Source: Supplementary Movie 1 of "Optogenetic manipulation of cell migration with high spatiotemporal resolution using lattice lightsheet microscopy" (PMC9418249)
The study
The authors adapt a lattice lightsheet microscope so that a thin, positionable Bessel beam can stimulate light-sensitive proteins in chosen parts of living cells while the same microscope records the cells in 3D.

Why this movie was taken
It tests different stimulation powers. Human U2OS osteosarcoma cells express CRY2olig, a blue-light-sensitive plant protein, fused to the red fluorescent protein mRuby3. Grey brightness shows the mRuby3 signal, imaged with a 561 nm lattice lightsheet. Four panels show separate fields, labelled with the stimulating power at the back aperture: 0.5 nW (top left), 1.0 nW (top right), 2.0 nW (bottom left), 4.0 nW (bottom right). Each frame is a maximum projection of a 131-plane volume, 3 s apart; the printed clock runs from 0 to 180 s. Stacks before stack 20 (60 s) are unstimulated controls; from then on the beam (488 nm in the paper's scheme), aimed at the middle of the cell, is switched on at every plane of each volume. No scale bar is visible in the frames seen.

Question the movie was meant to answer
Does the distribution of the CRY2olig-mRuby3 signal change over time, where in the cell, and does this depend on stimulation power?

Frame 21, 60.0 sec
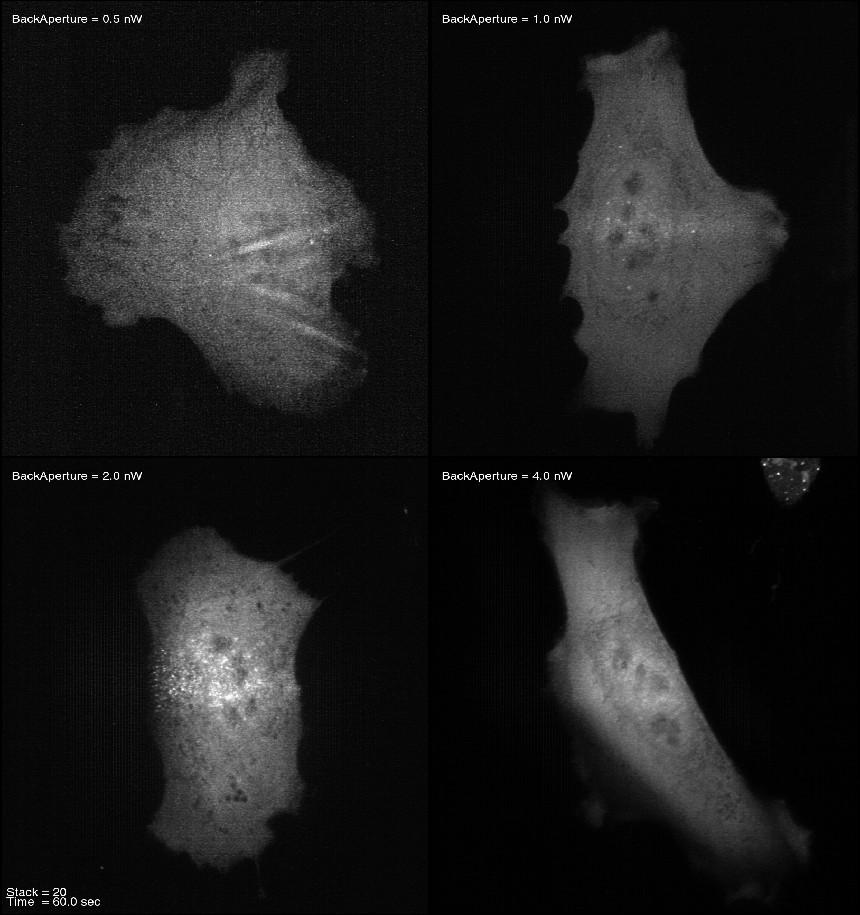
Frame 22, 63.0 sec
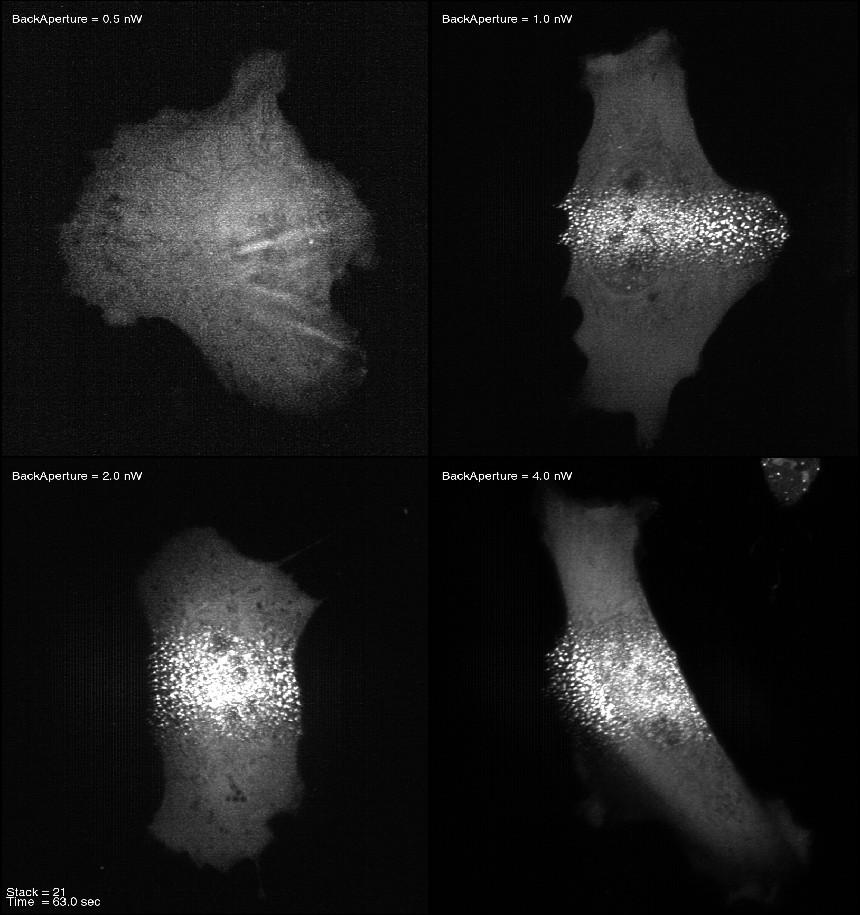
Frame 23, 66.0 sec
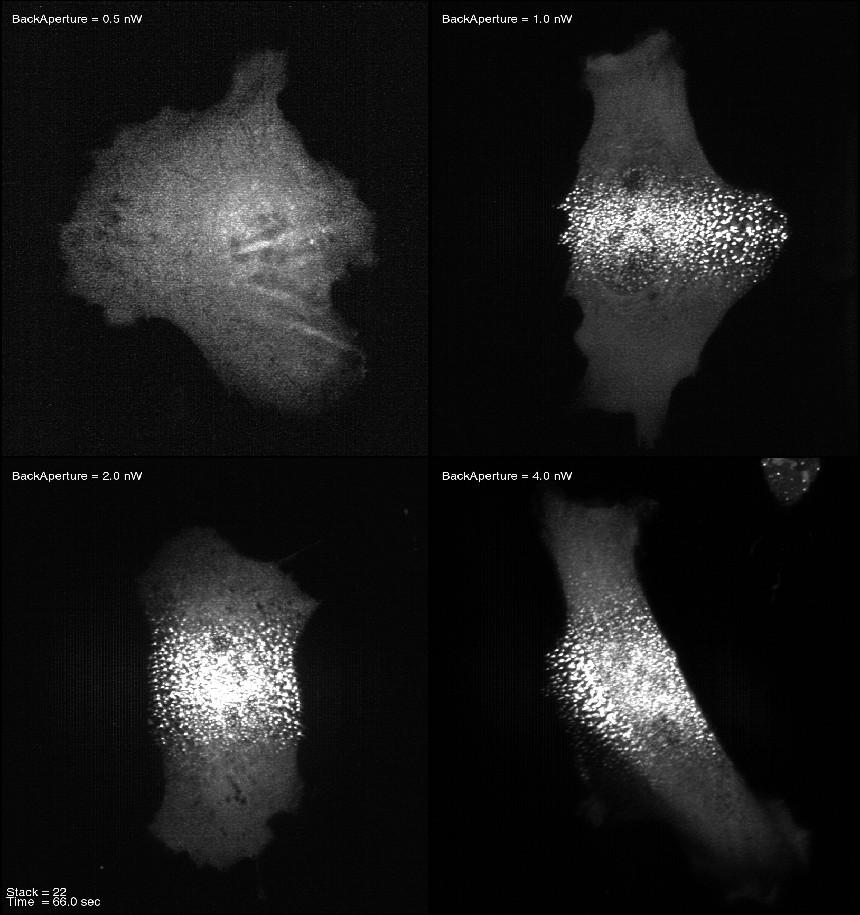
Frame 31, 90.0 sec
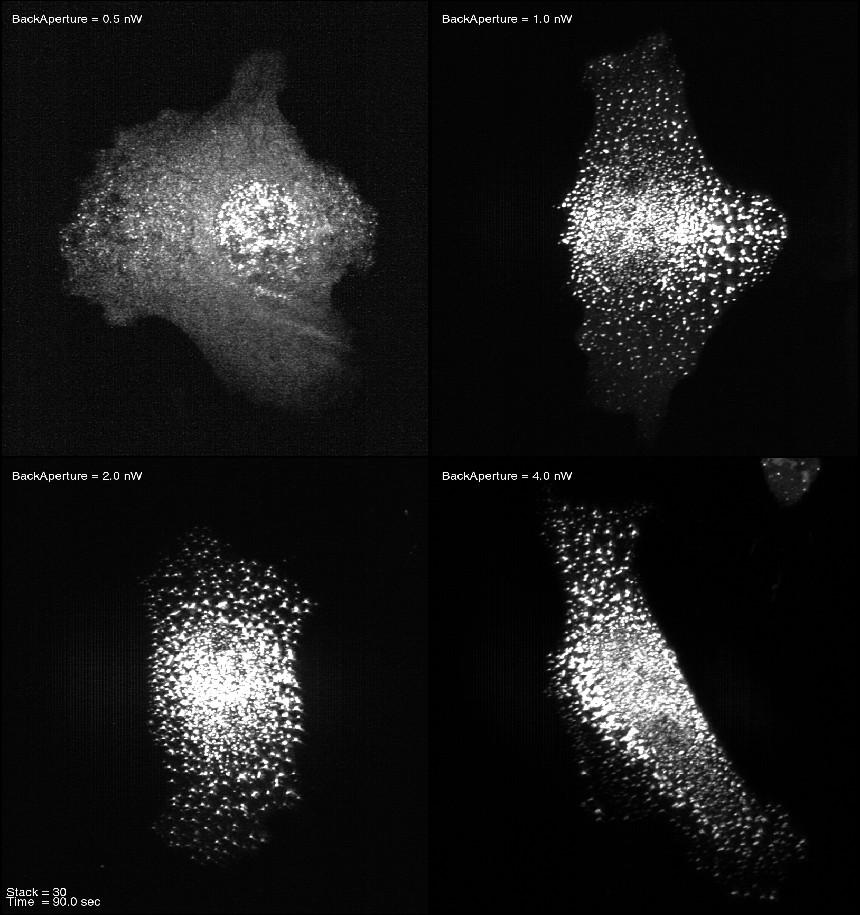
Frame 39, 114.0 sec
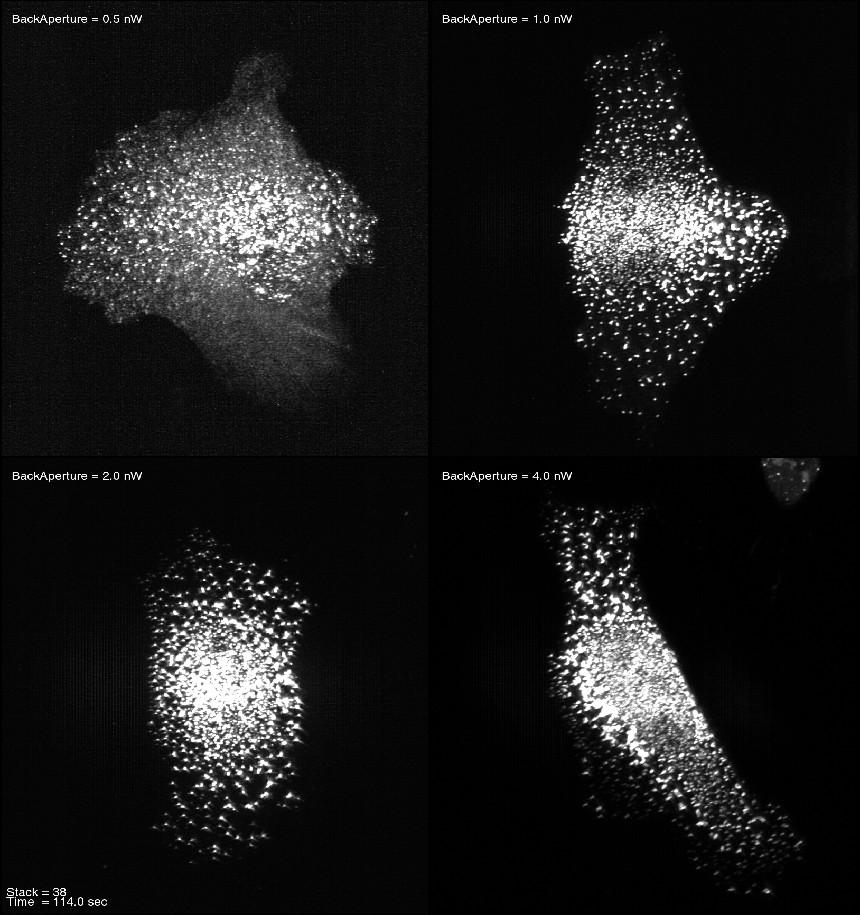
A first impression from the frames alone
Near threshold, the nucleus clusters before cytoplasm lying in the same beam band. Seen: puncta appear in the nucleus from about 69-75 s, and in cytoplasm at the same level only by 81-90 s. Cytoplasm later catches up and makes the more prominent clusters. Known: CRY2olig gathers at nuclear-speckle-like sites in HeLa cells (PMC5482817). Inference: the nucleus may have a lower nucleation threshold, through speckle seeding, crowding or slower escape of activated molecules, even though its clusters later grow less. Low light would then give unintended nucleus-selective activation. A thicker nuclear path or better local beam focus could also explain it.

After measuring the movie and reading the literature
Weak light clusters this protein in nucleus first
In both of the two barely stimulated cells that could be measured, a light-sensitive plant protein clumped in the nucleus before it clumped in most of the neighbouring cytoplasm, although both brightened about equally; in four more strongly stimulated cells the nucleus had no consistent lead.

CRY2olig, a plant photoreceptor variant, clusters in blue light. The first reader saw clusters in the nucleus before cytoplasm in the same beam band in the weakest-light panel. That is largely right, with limits. Thin cell edges are about as early as the nucleus, and one small right-hand cytoplasmic patch was transiently as early. The tests that would settle the cause, a speckle marker, nuclear- and cytoplasm-targeted CRY2olig and measured 3D concentration, cannot be run here.

What is seen: nuclear contrast reaches 0.10 at 15 s, right cytoplasm at 24-27 s, left mid cytoplasm at 36-45 s and left perinuclear at 42-54 s, wherever the band is placed. Nuclear-type clusters pasted into pre-light cytoplasm would have been obvious, z above 40 against 6-13 measured. Comparing only pixels of equal starting brightness, the nucleus still leads left cytoplasm, 15-18 s against 45-51 s.

It repeats in the one other weakly responding cell with raw brightness, stimulated at 514 nm: 8.0 puncta per 1000 px in the nucleus against 1.7-2.5 in cytoplasm near the end. So it holds in two of two such cells, as a bias and not an exclusion. Brightness matching at 514 nm leaves a smaller gap, 0.138 against 0.077. In four stronger cells (405 and 445 nm, 1 and 2 nW) there is no consistent lead. The basally shifted movie shows central spots first by eye, but its display is thresholded, and Fig. S6b shows the central site starting brighter with a similar early relative rise, so I do not count it.

Unequal light is not the favoured cause. Before most cytoplasm clusters, the band brightens similarly in both compartments, 1.25 against 1.21-1.28. That this gauges dose is inference. A lower nuclear nucleation threshold is my leading reading at about 45%; confinement of activated protein in the small nucleus, and true concentration or thickness, remain open.

The nearest known result is that CRY2olig gathers immediately at speckle-like nuclear sites in HeLa cells (PMC5482817). What is left is the dose dependence and the lag. The source paper shows parts without comment: the 514 nm cell in Fig. S4, central spots in Fig. 2b and a centrally placed early-rising trace in Fig. S6b. Fig. S5 shows delay with distance from the beam, not a compartment comparison. I score it a modest, dose-dependent case of a known nuclear preference, resting on two cells.

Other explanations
1. Nuclear confinement: the beam covers a larger share of the small closed nucleus, so activated protein is diluted less (about 25%). For: nuclear puncta appear above the band as early as in it (contrast 0.08 at 12 s), and fill the nucleus at 514 nm; early dead-end edges would also fit. Against: the brightening is neither stronger nor better retained in the nucleus. Not directly tested.
2. Concentration, thickness or projection (about 18%). For: MIP brightness nucleus 114, left perinuclear 97, left mid 78; 514 nm cell 132 against 88, and CRY2 oligomerisation is concentration-dependent. Against: brightness matching keeps a 30-33 s lead over left cytoplasm, and at 514 nm keeps part of it; the dimmest edge is early. No 3D data to settle it.
3. Beam focus at nuclear height (about 9%). For: dose varies with height along a tilted 20 um beam; Movie 4 cannot exclude it because of thresholding. Against: similar cytoplasmic brightening and a steep nuclear border.
4. Noise, display or scan order (about 3%): scan order gives at most 2.6 s; spike-in controls in both cells exclude poor detection.

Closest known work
Nearest, passages opened: PMC5482817. In HeLa cells after 1 s blue light CRY2olig accumulates at certain nuclear sites immediately, with SC35 speckle overlap, and also clusters in cytoplasm. Same: nuclear preference of CRY2olig. Left as new: only the dose dependence and the 10-40 s lag at similar in-band brightening, in two U2OS cells. It cites an earlier CRY2olig paper for the nuclear sites; I could not open that, so it may already contain more.
PMC5601944, passages opened: CRY2olig clusters in COS7 cytosol; no nuclear timing there.
PMC12661439, abstract opening only: concentration-dependent CRY2 oligomers, relevant to rival 2.
PMC8924372 and PMC6642089, abstract openings only: DNA or RNA seeding condensates elsewhere, analogy only.

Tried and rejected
- Row-wise contrast: mixes compartments.
- 4-5 sd onset rules: unstable, some fire before light.
- A nuclear lead at every dose: rejected. At 405 nm and 445 nm left cytoplasm is level with or ahead of the nucleus; at 1 and 2 nW both have clustered by frame 22, with higher cytoplasmic contrast.
- Nucleus before all cytoplasm: rejected for thin edges.
- 514 nm cell nucleus-only: rejected after puncta counts.
- Movie 4 as a repeat or as evidence against beam focus: withdrawn after Fig. S6b.
- Left cytoplasm concentration as the whole cause: not supported by brightness matching.

